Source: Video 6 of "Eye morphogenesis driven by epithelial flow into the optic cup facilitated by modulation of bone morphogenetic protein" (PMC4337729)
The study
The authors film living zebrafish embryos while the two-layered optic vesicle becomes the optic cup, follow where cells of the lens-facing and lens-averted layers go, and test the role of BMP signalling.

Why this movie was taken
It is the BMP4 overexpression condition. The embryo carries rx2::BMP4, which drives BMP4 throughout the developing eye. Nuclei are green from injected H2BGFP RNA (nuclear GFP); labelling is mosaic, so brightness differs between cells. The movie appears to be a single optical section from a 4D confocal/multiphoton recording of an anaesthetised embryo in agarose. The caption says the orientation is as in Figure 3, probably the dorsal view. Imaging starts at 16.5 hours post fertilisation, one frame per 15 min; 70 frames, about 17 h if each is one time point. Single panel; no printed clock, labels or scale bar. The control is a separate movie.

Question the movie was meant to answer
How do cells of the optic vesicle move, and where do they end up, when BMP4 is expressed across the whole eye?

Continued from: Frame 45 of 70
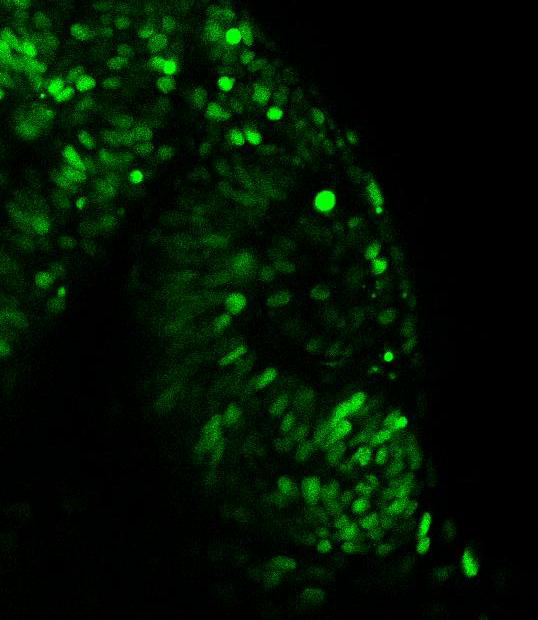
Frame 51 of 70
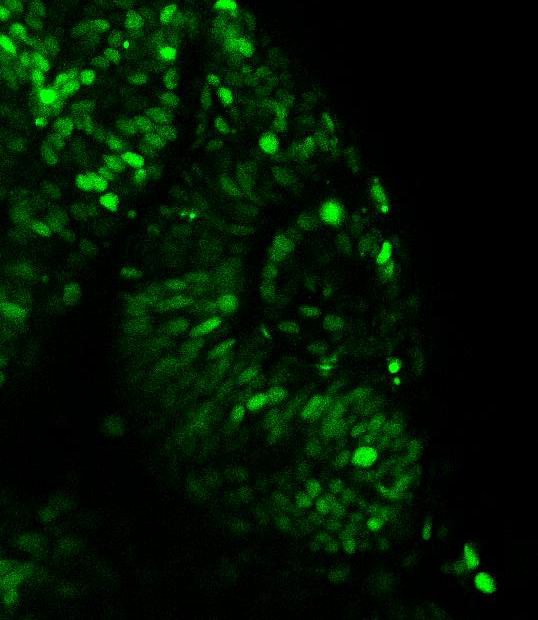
The lens is organising into an epithelial vesicle by about 29 hpf: its loose nuclei line up into a curved single row along the retina-facing side, and a narrow dark gap now separates them from the retina. The arc persists from one time point to the next, so it is real order, though a better section plane helps. Behind it, the retinal wall thickens: its back surface retreats from the lens by about one nuclear length while the cup deepens by about half that, as lengthening or added retinal cells would produce. Its radially elongated nuclei remain pseudostratified.

The rim remains packed with small, rounded nuclei and does not visibly thin, nor does a continuous sheet of flat nuclei spread over the back of the retina, as it does in the control movie from about 27.5 hpf. Earlier notes leaned toward continued feeding around the rim; this persistent crowding favours stalled or slowed flow under BMP4. One large rim nucleus brightens and rounds over half an hour, perhaps nearing mitosis.

The saturated sphere at the lens border swings back outward by most of the distance it had moved in, stays near there, then turns diffuse, so its earlier shift was not a steady displacement. Slim nuclei appear in the brain-eye cleft, perhaps periocular mesenchyme entering the section.

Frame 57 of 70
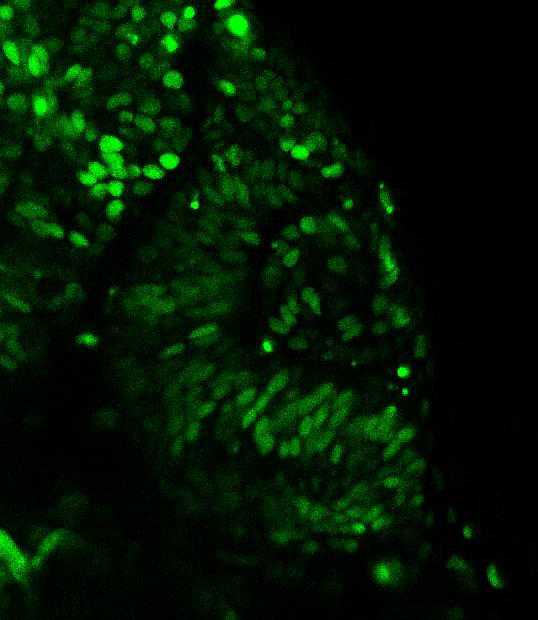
The lens-averted population is still a distinct group of cells at about 30.5 hpf, which favours stalled or incomplete rim flow under BMP4. A nucleus-poor band reappears behind the distal retina and holds for over an hour. On its lens side the retinal nuclei are long and radial; behind it lie smaller nuclei, many running along the band and still joined to the retina at the rim. In the control movie at this age only thin, flat nuclei lie behind the retina and no such group is seen, though that is one embryo in one section. The abrupt start points to a clearer section plane, and without tracking these cells' origin stays unproven.

The lens is filling in. More nuclei appear inside the arc and several on its retinal side are elongated, perhaps early fibre cells. Slim nuclei persist in the lens-retina gap and may be invading hyaloid or mesenchymal cells.

The saturated sphere at the lens border vanishes, then returns sharp for two time points, softens over two more and is lost again, so its earlier blurring was probably focus rather than degradation. Small fragments keep appearing within the retina, consistent with continuing cell death.

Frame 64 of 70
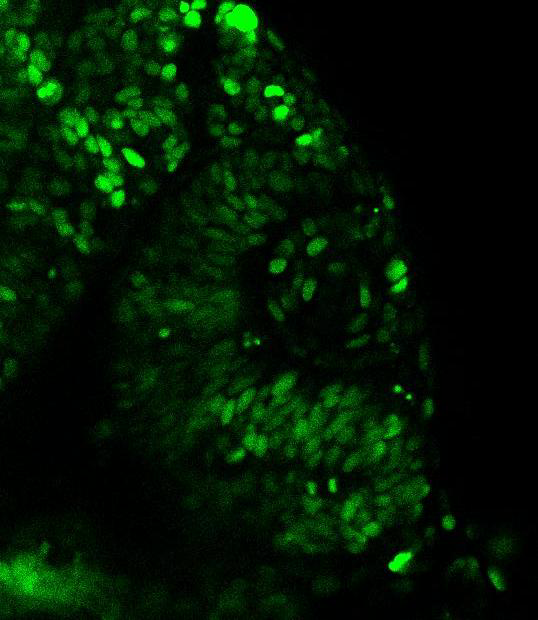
A cell divides in the nucleus-poor band behind the distal retina at about 32.25 hpf: a nucleus there brightens, then resolves within 15 minutes into two short parallel bars on either side of its former place, probably anaphase chromosomes. Pseudostratified cells divide apically, so this supports reading the band as the remaining apical interface between retina and lens-averted cells. Behind it, lens-averted nuclei still form a rounded heap several nuclei deep, joined to the retina at the rim. They neither thin into a flat sheet nor visibly empty into the cup. The control eye at this age has only flat nuclei there, so the case for stalled flow under BMP4 is strengthened.

The lens nuclei now follow a rounder outline with few near the centre, probably as cells rearrange concentrically, although the section may also differ. A bright body in the lens-retina gap holds for over an hour, then gives way to small fragments within 15 minutes, suggesting apoptosis there. In the proximal retina, a small body appears to move lensward over two intervals and looks paired, perhaps engulfed debris.

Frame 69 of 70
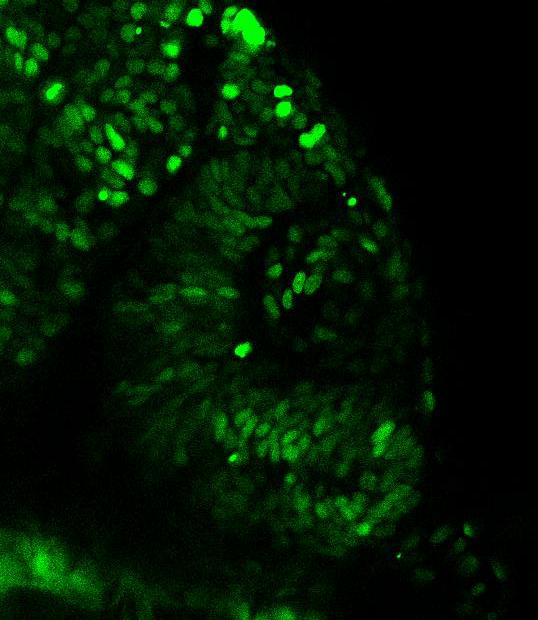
Cells in the lens-averted heap remain behind the distal retina at about 33.5 hpf, still joined to it at the rim. They keep dividing at the interface: the two bars become slim paired nuclei within 15 minutes, and a ragged plate, probably another mitosis, then appears beside them. The heap neither empties into the cup nor spreads as a flat sheet, although the dark band separating it varies with the section. Seventeen hours on, an eye has cupped around a lens while part of its lens-averted population remains outside. The control eye at this age lacks such a heap, and work on the same transgene reports that rx2-driven bmp4 especially arrests the temporal flow (PMC6395882), so stalled rim flow with bending spared is the best reading. Without tracking, those cells' origin is not proven.

At the lens-retina border, a compact body brightens and stays nearly in place for 45 minutes, probably a dying cell or collected debris. In the brain, a smooth saturated sphere drifts, then steps toward the eye-facing edge before vanishing. An apoptotic body carried by a phagocyte is possible, but no carrier is visible.

Lens nuclei now cluster on the retina-facing side, so the earlier ring partly depended on section depth.

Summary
The zebrafish eye starts as a flattened, two-layered vesicle. It becomes a cup as the lens-facing layer bends around the lens and, in normal embryos, most lens-averted cells flow around the rim into the retina. Here, under rx2::BMP4, the layers stay joined around the free, probably temporal, rim. That end advances by two to three nuclear lengths by about 21.75 hpf. The middle of the lens-facing layer begins to draw away from the surface at about 18.25-18.75 hpf, forms a shallow bend by 19.25 hpf, deepens most between about 22.25 and 24.5 hpf, and slows to a plateau by about 29 hpf as the retinal wall behind the lens thickens. The lens is a rounded mass by 25 hpf and an organised epithelial body by about 29 hpf. Cells divide near the luminal band throughout, so some nuclear movement is cell-cycle migration. Probable dying cells recur in brain, retina, ectoderm and lens. Lens-averted nuclei slide toward the rim, mainly between about 22 and 25 hpf, but crowding at the rim persists, and a lens-averted heap remains behind the distal retina at 30.5-33.5 hpf.

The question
The movie, read beside the control, answers this in large part. Bending proceeds despite BMP4, and a cup surrounds a lens by the end, perhaps an hour or two behind the control embryo. A bright rim nucleus advances about one nuclear length toward the lens-facing side (frames 14-16), then almost stops. A group of lens-averted nuclei moves toward the rim by more than the head shifts (frames 24-35), suggesting limited early flow. Yet cells joined to the retina at the rim remain lens-averted in frames 57, 64 and 69, several nuclei deep, neither emptying into the cup nor flattening like pigment epithelium. In the control movie, flat nuclei spread behind the retina from about 27.5 hpf and no heap is seen. A second rx2::BMP4 embryo with labelled membranes also keeps a rounded, columnar fold at the corresponding rim. This fits stalled flow, and later work by others reports that rx2-driven bmp4 especially arrests flow on the temporal side, with oversaturated BMP antagonist as the likely cause (PMC6395882). Cell origins cannot be established from this section: the label is mosaic, depth shifts, and no cell is followed from layer to layer.

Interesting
1. Bending may be partly separable from rim flow, since the retina cups while lens-averted cells remain outside. In normal zebrafish, basal constriction and active rim-cell migration both contribute (PMC5380436), so BMP4 may hit mainly the second. Confidence is moderate that both occur, low on mechanism. Test by tracking photoconverted cells in 3D in controls and BMP4 embryos, imaging basal actomyosin and rim-cell protrusions.

2. The retained heap looks thick rather than flat, and a probable anaphase (frame 64) and a ragged plate (frame 66) occur in the band beside it. These cells may keep a proliferative, retina-like state in a pigment-epithelium position; when rim migration is blocked in other ways, stranded cells still adopt neuroepithelial fate (PMC5380436). Confidence in the heap is fairly high; in its identity, low, and the dividing cells could belong to either layer. Test with vsx2 and tfec reporters, a membrane label and phospho-histone H3.

3. Condensed bodies and fragments recur at the lens-retina border (frames 29-69). They could reflect normal lens morphogenesis, BMP4, or toxicity from heavy H2BGFP loading. By eye the control, with the same nuclear label, shows few there, but label level and section differ. Death is fairly likely; its cause is unknown. Compare caspase-3 staining in BMP4 and control siblings, with and without injection, and label phagocytes.

